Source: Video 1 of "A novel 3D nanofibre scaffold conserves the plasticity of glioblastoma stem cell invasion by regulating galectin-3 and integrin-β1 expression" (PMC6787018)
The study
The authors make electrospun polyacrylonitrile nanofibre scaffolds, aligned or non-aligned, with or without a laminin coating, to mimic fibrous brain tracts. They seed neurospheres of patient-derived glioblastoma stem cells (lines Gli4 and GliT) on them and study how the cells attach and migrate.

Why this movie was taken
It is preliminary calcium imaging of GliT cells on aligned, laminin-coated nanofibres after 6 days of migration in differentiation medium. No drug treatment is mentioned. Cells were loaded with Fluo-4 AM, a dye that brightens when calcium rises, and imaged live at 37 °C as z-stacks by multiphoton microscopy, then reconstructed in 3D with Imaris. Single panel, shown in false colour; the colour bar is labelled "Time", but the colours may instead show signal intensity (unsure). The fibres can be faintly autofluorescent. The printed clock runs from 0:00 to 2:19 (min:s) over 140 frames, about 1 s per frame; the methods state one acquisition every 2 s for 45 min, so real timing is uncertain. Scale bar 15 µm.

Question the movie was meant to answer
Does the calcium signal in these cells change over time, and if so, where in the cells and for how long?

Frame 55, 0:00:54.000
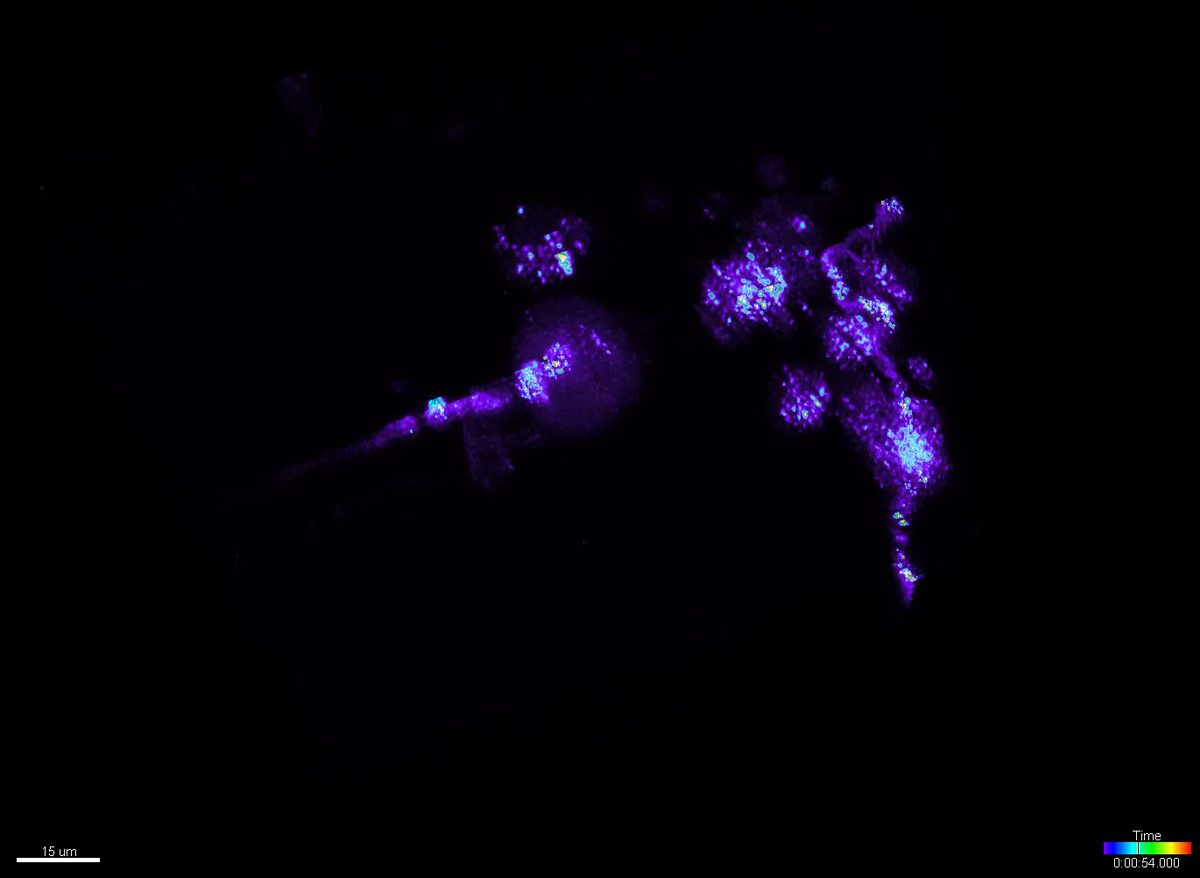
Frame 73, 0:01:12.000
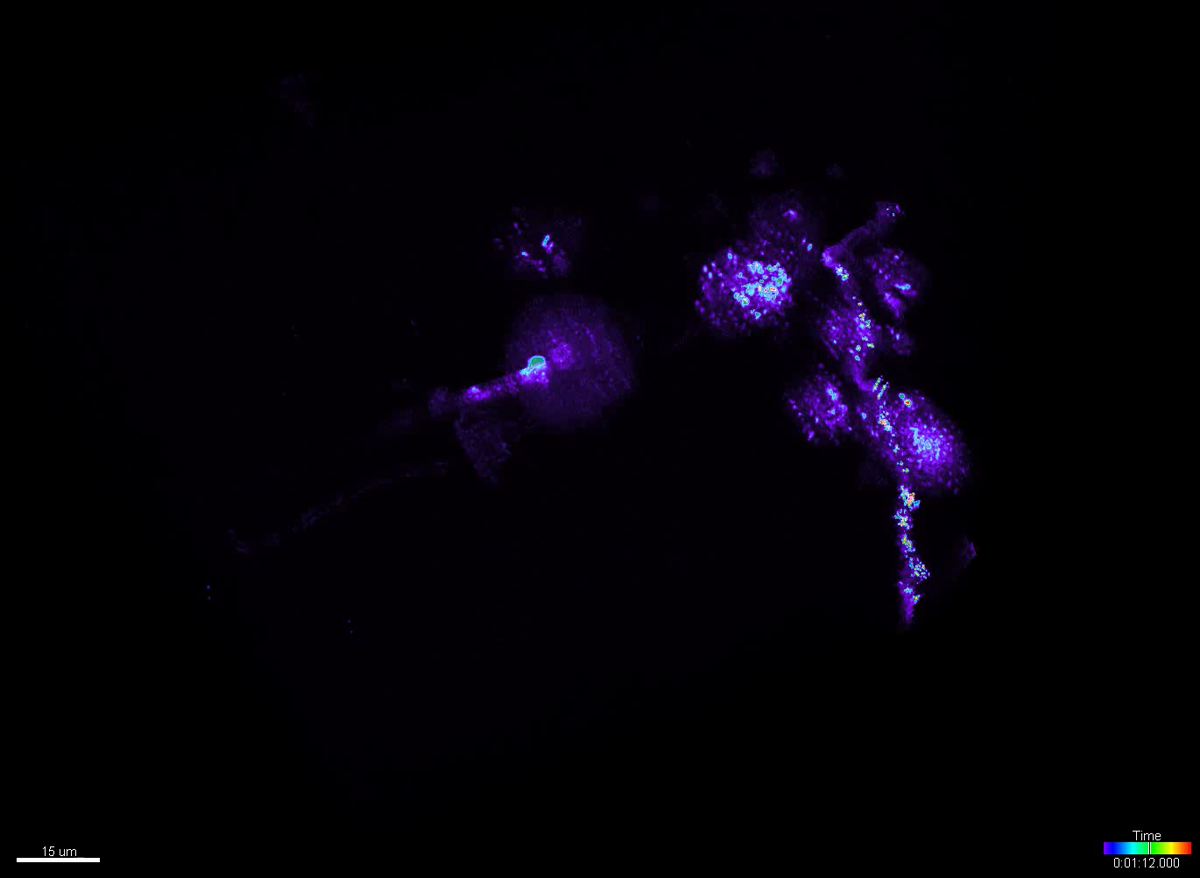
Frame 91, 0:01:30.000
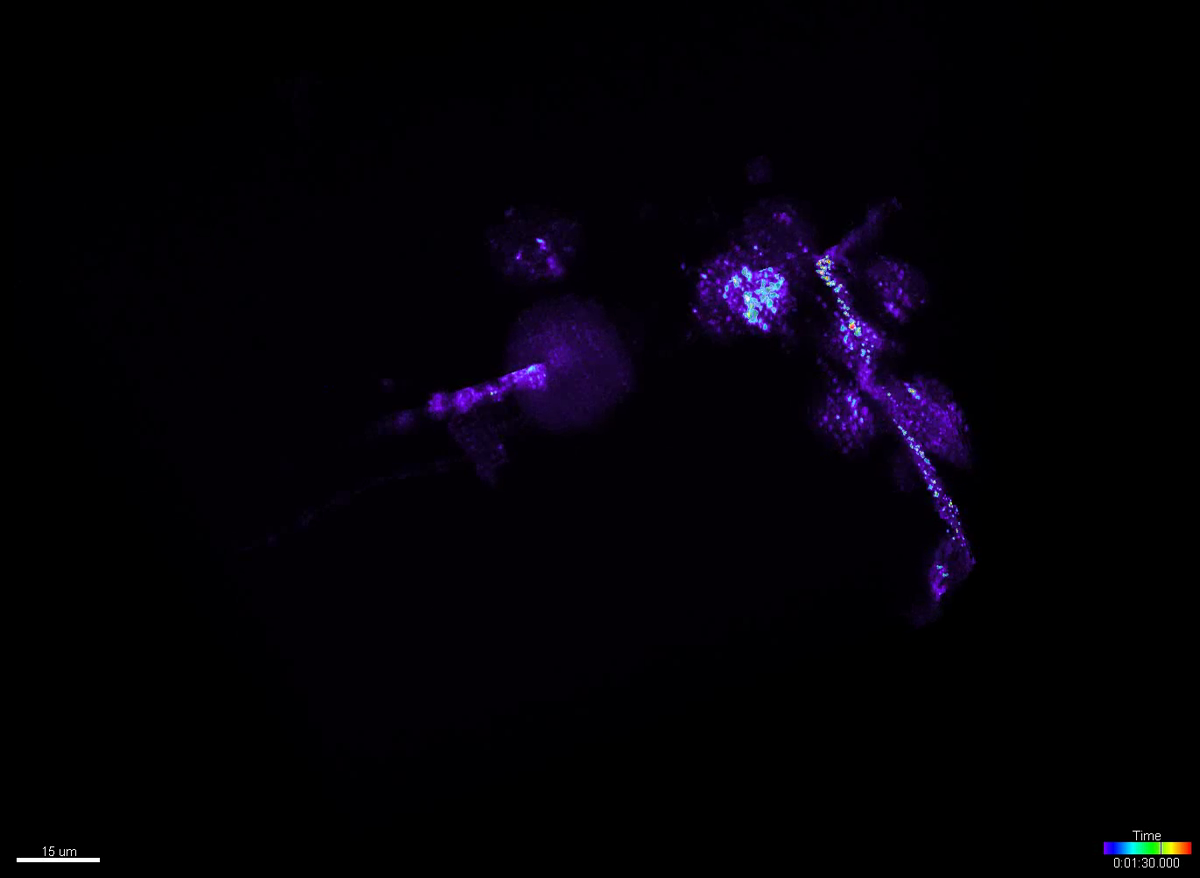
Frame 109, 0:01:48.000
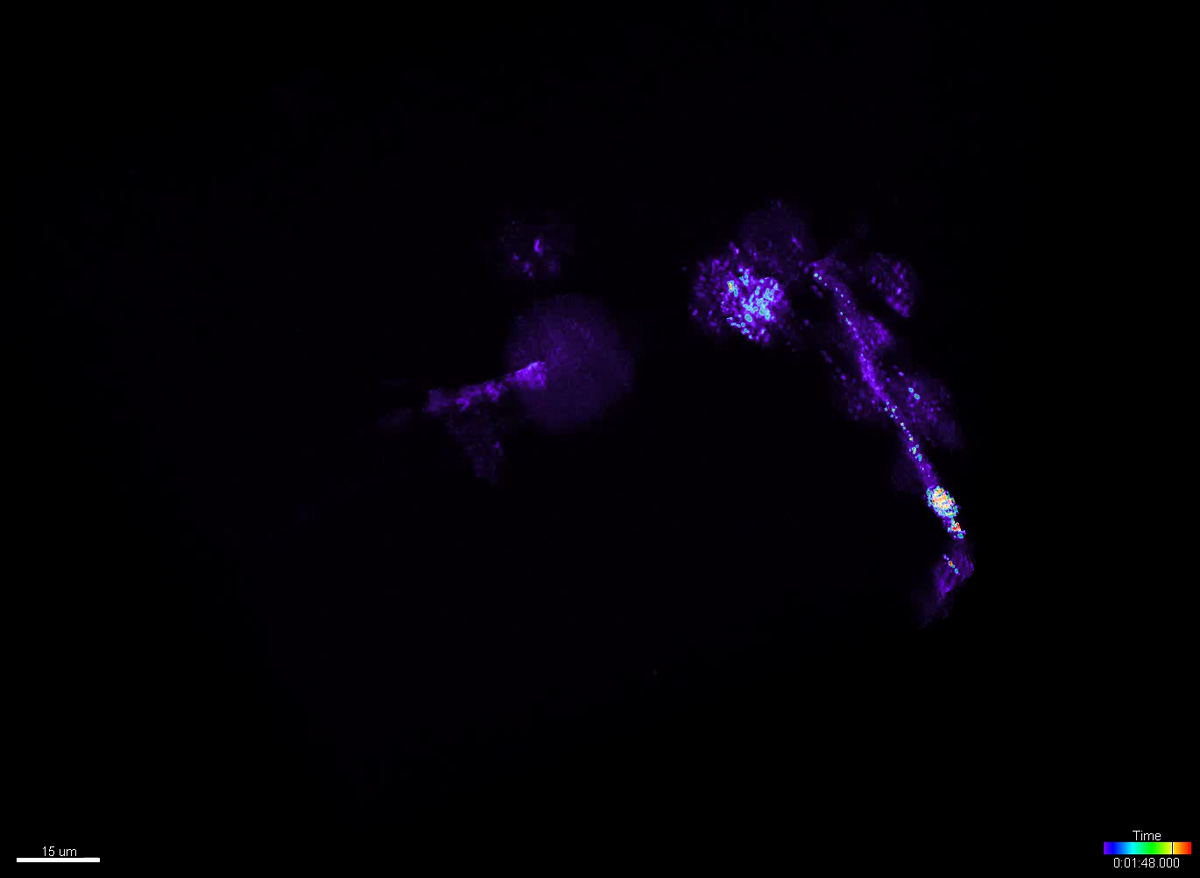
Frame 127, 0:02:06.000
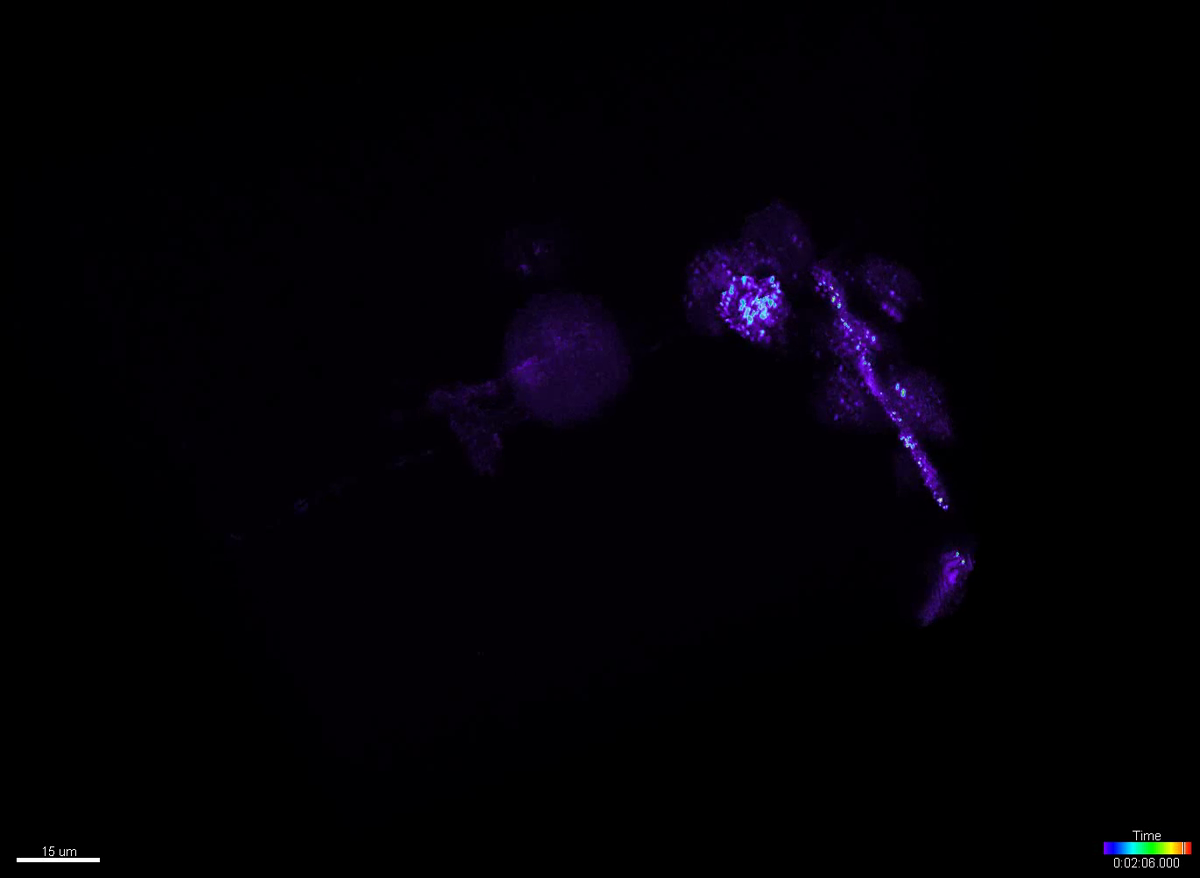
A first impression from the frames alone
A smooth, mostly quiet segment separates two active zones on an apparently continuous strand. Seen: in many frames (for example 60, 64, 76, 80, 84, 88, 112 and 120) bright beads occupy the strand above and below a middle segment, which stays visible as a smooth dim shaft with few or no hotspots. It remains visible, so simple loss from the recorded depth does not explain the missing beads. Inference: this may be why no front was ever traced between upper and lower sites. The segment could lack ER or mitochondrial clusters, act as a calcium sink, or mark where processes of two different cells meet end to end.

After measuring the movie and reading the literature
A bead-free stretch on a glioblastoma strand
On one strand among cultured glioblastoma cells, a stretch of about 8 micrometres stays evenly lit but seldom shows the bright calcium-dye beads seen above and below it, and one movie cannot say whether this is a biological boundary, a stretch without dye-filled organelles, two overlapping processes or an effect of the 3D view.

The cause cannot be tested here: that needs membrane, ER and mitochondrial labels and the raw z-stack. What can be tested is whether the quiet stretch exists, on one strand in one movie.

The movie shows GliT glioblastoma cells loaded with Fluo-4 AM. A thick strand on the right carries bright beads, with a smooth stretch between. In a straightened trace of frames 54-129, a short window there holds a bead in 16 of 76 frames, against 83-93% of frames over most of the strand away from it. The bead-free gap has a median of 7.7 um; gaps well away from it are 2-3 um. Rolling the pattern along the strand never gave a place this quiet in 400 draws. A local-contrast detector and two other ways of locating the stretch agree.

Two details need correcting. The stretch is not dim: its even glow is brighter than the rest of the strand. Nor is it always silent: beads enter its edges in frames 66-81 and 88-108, and it is busier before frame 80 (38%) than after (12%).

The likeliest account is cytoplasm poor in bead-forming structures, which is inference. Fluo-4 AM can gather in intracellular bodies (PMC5146291), and puncta in a static soma persist. Against this, strand beads keep almost no positional memory after 10 frames, so fixed organelles explain them poorly.

Two rivals remain close. Two processes may overlap: in frames 74 and 100 the lower bead row begins beside the shaft, with a small offset. Or the view may hide beads at a bend in depth: the quiet place hardly moves in the picture, although it stays smooth when the strand looks straight.

The proposed calcium barrier gains no support. Activity above and below is uncorrelated beyond chance, but so mostly is activity between places on the same side. There is no front to stop. A delayed glow after upper beads is lost with stronger detrending.

Another smooth stretch, bead-poor in frames 29-48, lay elsewhere, so such stretches are not unique. My trace of a second process failed.

The paper mentions only preliminary local transients in filopodia. None of its six figures, nor the supplement text, shows calcium. Astrocyte nodes and shafts (PMC7170846) are the nearest opened precedent. What is left as new is one bead-poor stretch of unknown cause.

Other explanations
1) Two processes overlapping or meeting, about 28%. For: in frames 74 and 100 the lower bead row starts beside the shaft; bead centroids 2-4 px off the shaft at the edges; bead area 7 px above, 4 px below. Against: offsets are small, beads few there, and size may follow depth or view angle. 
2) View geometry or rendering (bend in depth, front surface hiding beads, interpolation), about 27%. For: it stays near one screen position and lies where the strand curves in frames 58-96; 3D Imaris view. Against: still bead-poor when the strand looks straight (frames 106-122), though depth is unseen. 
3) Active barrier or sink stopping a front, about 5%. Tests came out without support: upper-lower correlation 0.25 lies inside the shift null (-0.26 to 0.36), and windows 40-60 px apart on one side are mostly as uncorrelated; no front to stop. Shaft glow 2 frames after upper beads (r=0.49, p=0.02) drops to 0.21 (p=0.49) with sixth-order detrending; in that setting lower beads give r=0.35 (p=0.02), not seen with milder detrending. Neither transmission nor blocking is shown. 
4) Loss of focus, dye or bleaching as sole cause: rejected to about frame 130 by the bright shaft; the fixed box fades after 132. 
5) Bare autofluorescent fibre: unlikely; fibres average 0.65 um (Fig 1g) and the stretch is several times wider by eye.

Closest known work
Nearest opened: PMC7170846 (passages): astrocyte nodes are isolated Ca2+ microdomains joined by shafts. Same: active sites along processes separated by shaft. Differs: spacing about 1 um, STED and FRAP in brain slices. Left as new: only one 8-um bead-poor stretch on one glioblastoma strand, cause unknown. 
PMC8806189 (passages): Muller glia stalks and lateral processes are separate calcium compartments; evoked by retinal waves. 
PMC5146291 (passages): calcium at filopodia tips of cancer cells; Fluo-4 accumulates in intracellular bodies; no quiet mid-segment in the passages. 
PMC11457690 (abstract opening only): calcium transients in glioblastoma microtube networks. 
PMC10598779, PMC13578765 (openings only): nanotubes and mitochondrial transfer in glioblastoma.

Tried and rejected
Focus or dye loss as sole cause. Chance gap (arc-roll null). Artefact of the colour threshold or of mid-point snapping. Barrier to a front. Dim spread from upper beads (not robust). Pure shot noise for soma puncta. Permanently silent segment (16 of 76 frames active). Second strand for comparison: left-process trace failed.

